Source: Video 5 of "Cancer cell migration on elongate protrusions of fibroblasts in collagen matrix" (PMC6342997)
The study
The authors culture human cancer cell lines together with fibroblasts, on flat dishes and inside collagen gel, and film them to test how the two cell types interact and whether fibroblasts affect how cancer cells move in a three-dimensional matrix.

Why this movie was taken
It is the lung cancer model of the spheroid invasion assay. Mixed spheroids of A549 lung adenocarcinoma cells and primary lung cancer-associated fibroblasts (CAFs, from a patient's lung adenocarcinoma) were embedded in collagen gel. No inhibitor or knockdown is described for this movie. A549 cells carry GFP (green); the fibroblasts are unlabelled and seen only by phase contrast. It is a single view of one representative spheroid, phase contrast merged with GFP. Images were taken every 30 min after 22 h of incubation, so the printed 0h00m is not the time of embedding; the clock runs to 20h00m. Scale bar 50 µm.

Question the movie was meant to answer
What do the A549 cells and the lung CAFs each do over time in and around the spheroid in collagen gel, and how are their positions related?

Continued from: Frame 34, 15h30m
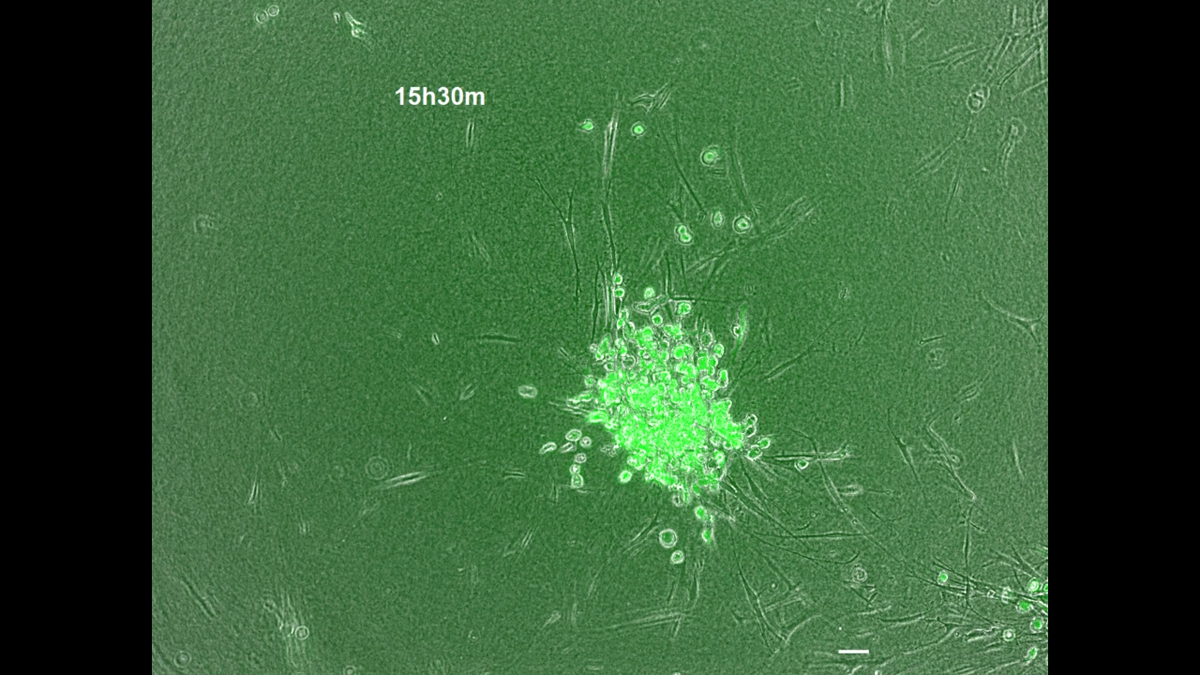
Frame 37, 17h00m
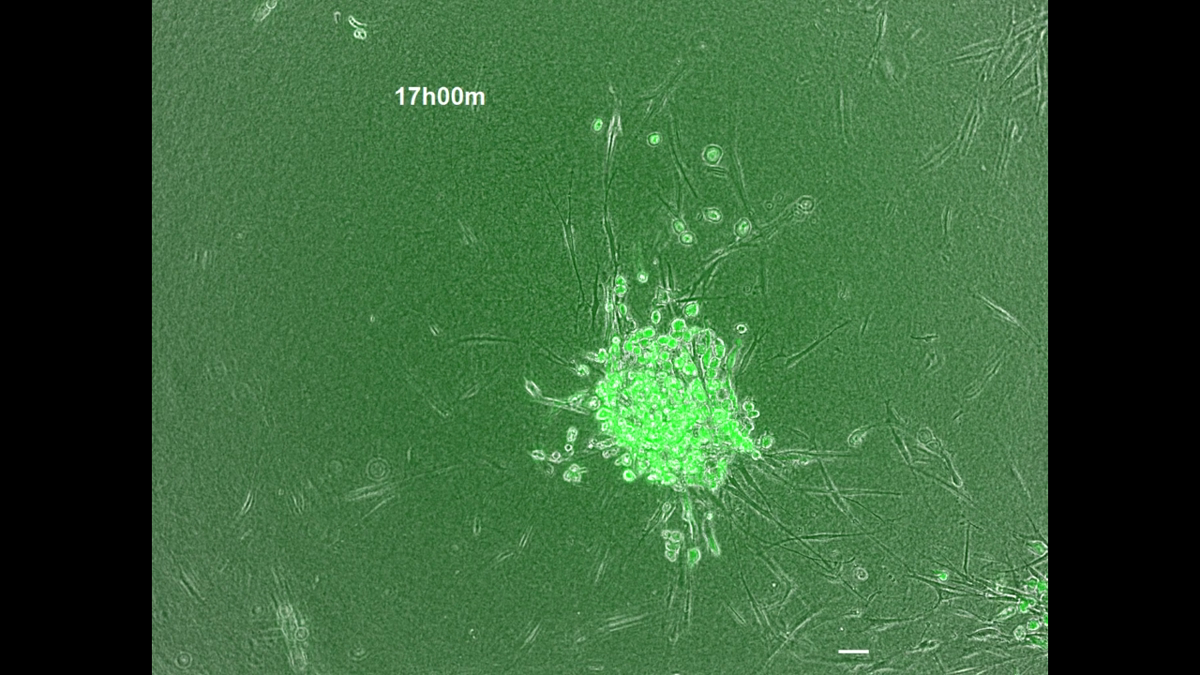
The file on the far flank is extending again as A549 cells move up from behind. CAF-like strands and a thin GFP-positive streak emerge from the core there by 16h00m. By 16h30m a bright A549 cell lies on that axis, still drawn out towards the core, and in the last half hour it gains about 30 µm to draw level with or just pass the file's leading bright A549 cell, which has stretched into a spindle after little net gain. This fits a shared CAF or aligned-collagen path, although CAF pulling remains possible. The large, dim sphere breaks into a cluster of small bodies by 16h30m, beside the file's earlier front cell; mitosis, blebbing or death could all look like this.

The A549 cell that was sliding back towards the core completes its return, merging with the rim by 17h00m. Cohesion with other A549 cells can therefore recapture a cell that had left.

CAFs also switch between rounding and spreading. One rounds at an outer process end by 17h00m, through mitosis or retraction. The cell that had moved out from the pair beside the spheroid also respreads, meeting a process that runs back to the core. The outermost A549 cells remain rounded; one drifts toward the long CAF and another away, so nearby CAFs still impose no single direction.

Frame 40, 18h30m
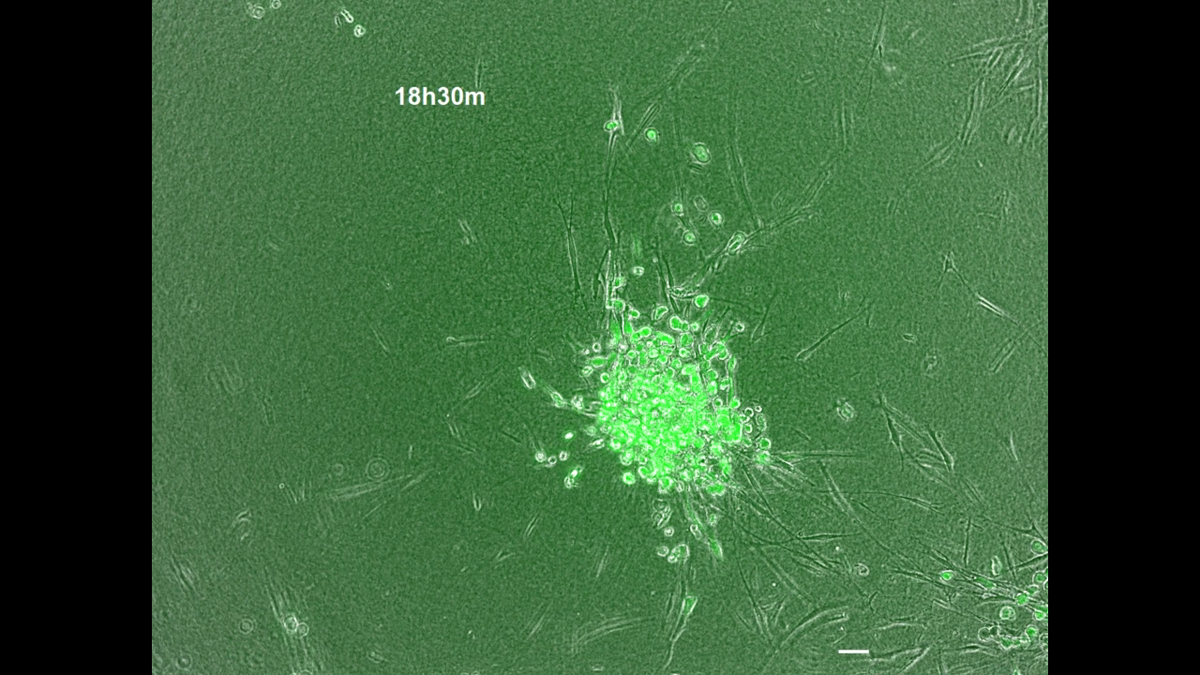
The far-flank file is producing a sustained run, apparently with a CAF ahead. The A549 cell that had drawn level with the former front advances about 25–30 µm every half hour, or about 80 µm in total, drawn out or wedge-shaped. It remains on a strand, probably a CAF, whose outer end also shifts outward, so following and being carried both fit. The spindle-shaped former front hardly moves, while another A549 cell stretches behind it from the core; adhesion to a moving CAF or to its track could explain the difference.

Beside them, the cluster spreads into separate bodies of unequal size. At least one remains a GFP-positive cell and moves about 25 µm outward to join others, while the smaller ones stay round, refractile and GFP-poor. Neither a clean two-way mitosis nor death of the whole group fits; one cell may have fragmented or divided abnormally beside surviving neighbours.

The CAF rounded at an outer process end flattens by 17h30m and extends again, favouring transient retraction. Two outer A549 cells drift about 20 µm sideways or inward to meet long CAFs, one stretching along its CAF, so encounters also begin away from the spheroid.

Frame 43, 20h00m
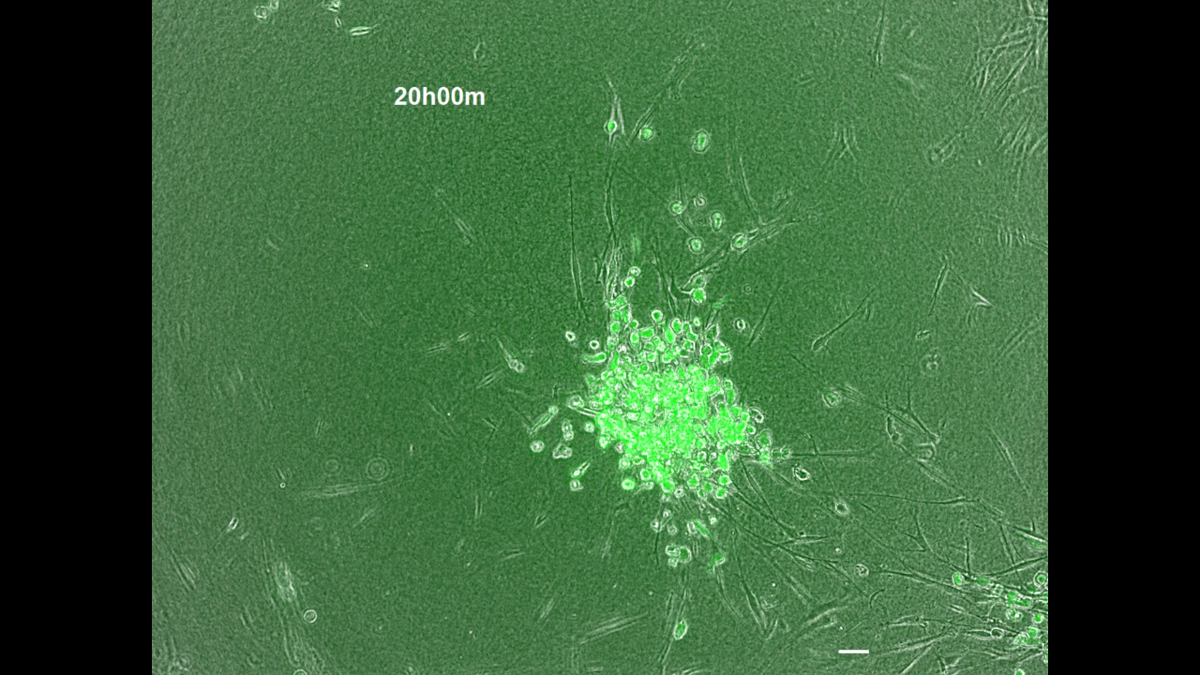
The far-flank A549 run ends in another release of grip. Its front cell gains almost 50 µm along the CAF-like strand, all by 19h30m, then rounds near the strand's visible outer end. The former front also shortens and rounds after little gain, while another A549 cell stretches behind it. The path therefore remains usable, but adhesion is intermittent.

At the CAF roots, A549 cells still line the long CAFs. A thin GFP-positive streak there, faint at 18h30m, lengthens outward to about 40 µm by 19h00m and persists, whereas a second extension nearby is gone by 19h30m, so protrusion and withdrawal continue side by side. The cell at the end of the longest CAF path stays put. In the CAF bundle on another flank, two unlabelled cells round up, one by 19h00m and one by 20h00m, through mitosis or retraction.

After 20 h, CAFs reach farthest and most A549 cells remain in the core. A549 outgrowth follows CAF-rich directions, sometimes reversing or leaving the CAF, which favours guidance over steady towing. Without a CAF-free control, this movie cannot show that CAFs are required.

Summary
The spheroid works as a cohesive A549 mass from which contractile CAFs extend, probably leaving surfaces or aligned collagen that A549 cells use intermittently. At 0h00m, CAFs already radiate from a compact GFP-bright core, and A549 cells sit along some processes. Most early A549 protrusions near CAF roots draw back by 3h30m, as cohesion would do, but one becomes a spindle-shaped A549 cell that leaves the rim by 5h30m, shuttles in and out, and rejoins the rim by 17h00m. From 5h30m to 7h30m another A549 cell advances about 80 µm along the longest CAF process, stalls as its tail loses contact with the CAF tip at 8h30m, rounds, and probably divides by 10h00m; the pair moves back about 25 µm by 11h30m. Meanwhile the CAF-rich margin loosens, and by 20h00m the GFP-positive mass is about half again larger in projection, with separate cells around it; spreading and probable divisions could both contribute. The far-flank file forms by 11h30m, pauses, and then produces the longest late run, about 130 µm from 17h00m to 19h30m, along a probable CAF. CAFs move, round and respread throughout. A549 outgrowth is therefore a cycle of grip, movement, release and sometimes return, biased by CAF paths.

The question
CAFs extend and migrate through the gel, while most A549 cells remain in the core and a minority move out along CAF-rich directions. CAFs occupy the outer positions at 0h00m and 20h00m, and their processes precede A549 cells on the longest path (0h00m to 7h30m). The far-flank run (17h00m to 19h30m) is the best case of apparent following. Inward movement of the pair by 11h30m, crossing of a CAF by 15h30m and return of an escaped A549 cell by 17h00m argue against steady towing. The movie answers the positional question partly: association is clear, but leadership at the core is uncertain because filming begins after 22 h. In another system, adenoid cystic carcinoma cells followed tracks behind CAFs (PMC4782997), but without a CAF-free control this movie cannot show that CAFs are required.

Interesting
1. CAF strands become denser between the spheroid and a second group of CAFs and GFP-positive cells at the field's edge (0h00m versus 20h00m). Mutual traction may align collagen into a bridge. The strands are clear, the mechanism a guess. Fibre imaging with myosin inhibition, and spheroids placed at different distances, would test it.

2. Some A549 cells travel while mostly rounded, notably from 5h30m to 7h30m. They could use weak-adhesion motility or ride on a CAF. Movement is certain, mode uncertain. Labelling CAFs and tracking collagen beads, then blocking β1 integrin or ROCK, could separate these.

3. A small unlabelled body, about 20 µm long, crawls roughly 240 µm toward the spheroid between 0h00m and 6h30m, and a thin strand stays by the outer A549 cell after the CAF tip separates at 8h30m. CAFs may shed motile or adhesive pieces of their processes, which could guide A549 cells without a whole CAF present. The track is clear; the CAF origin is probable, and no pinching-off was seen for the crawling body. Labelled CAF membranes and nuclei would show whether such bodies lack a nucleus and whether A549 cells follow them.

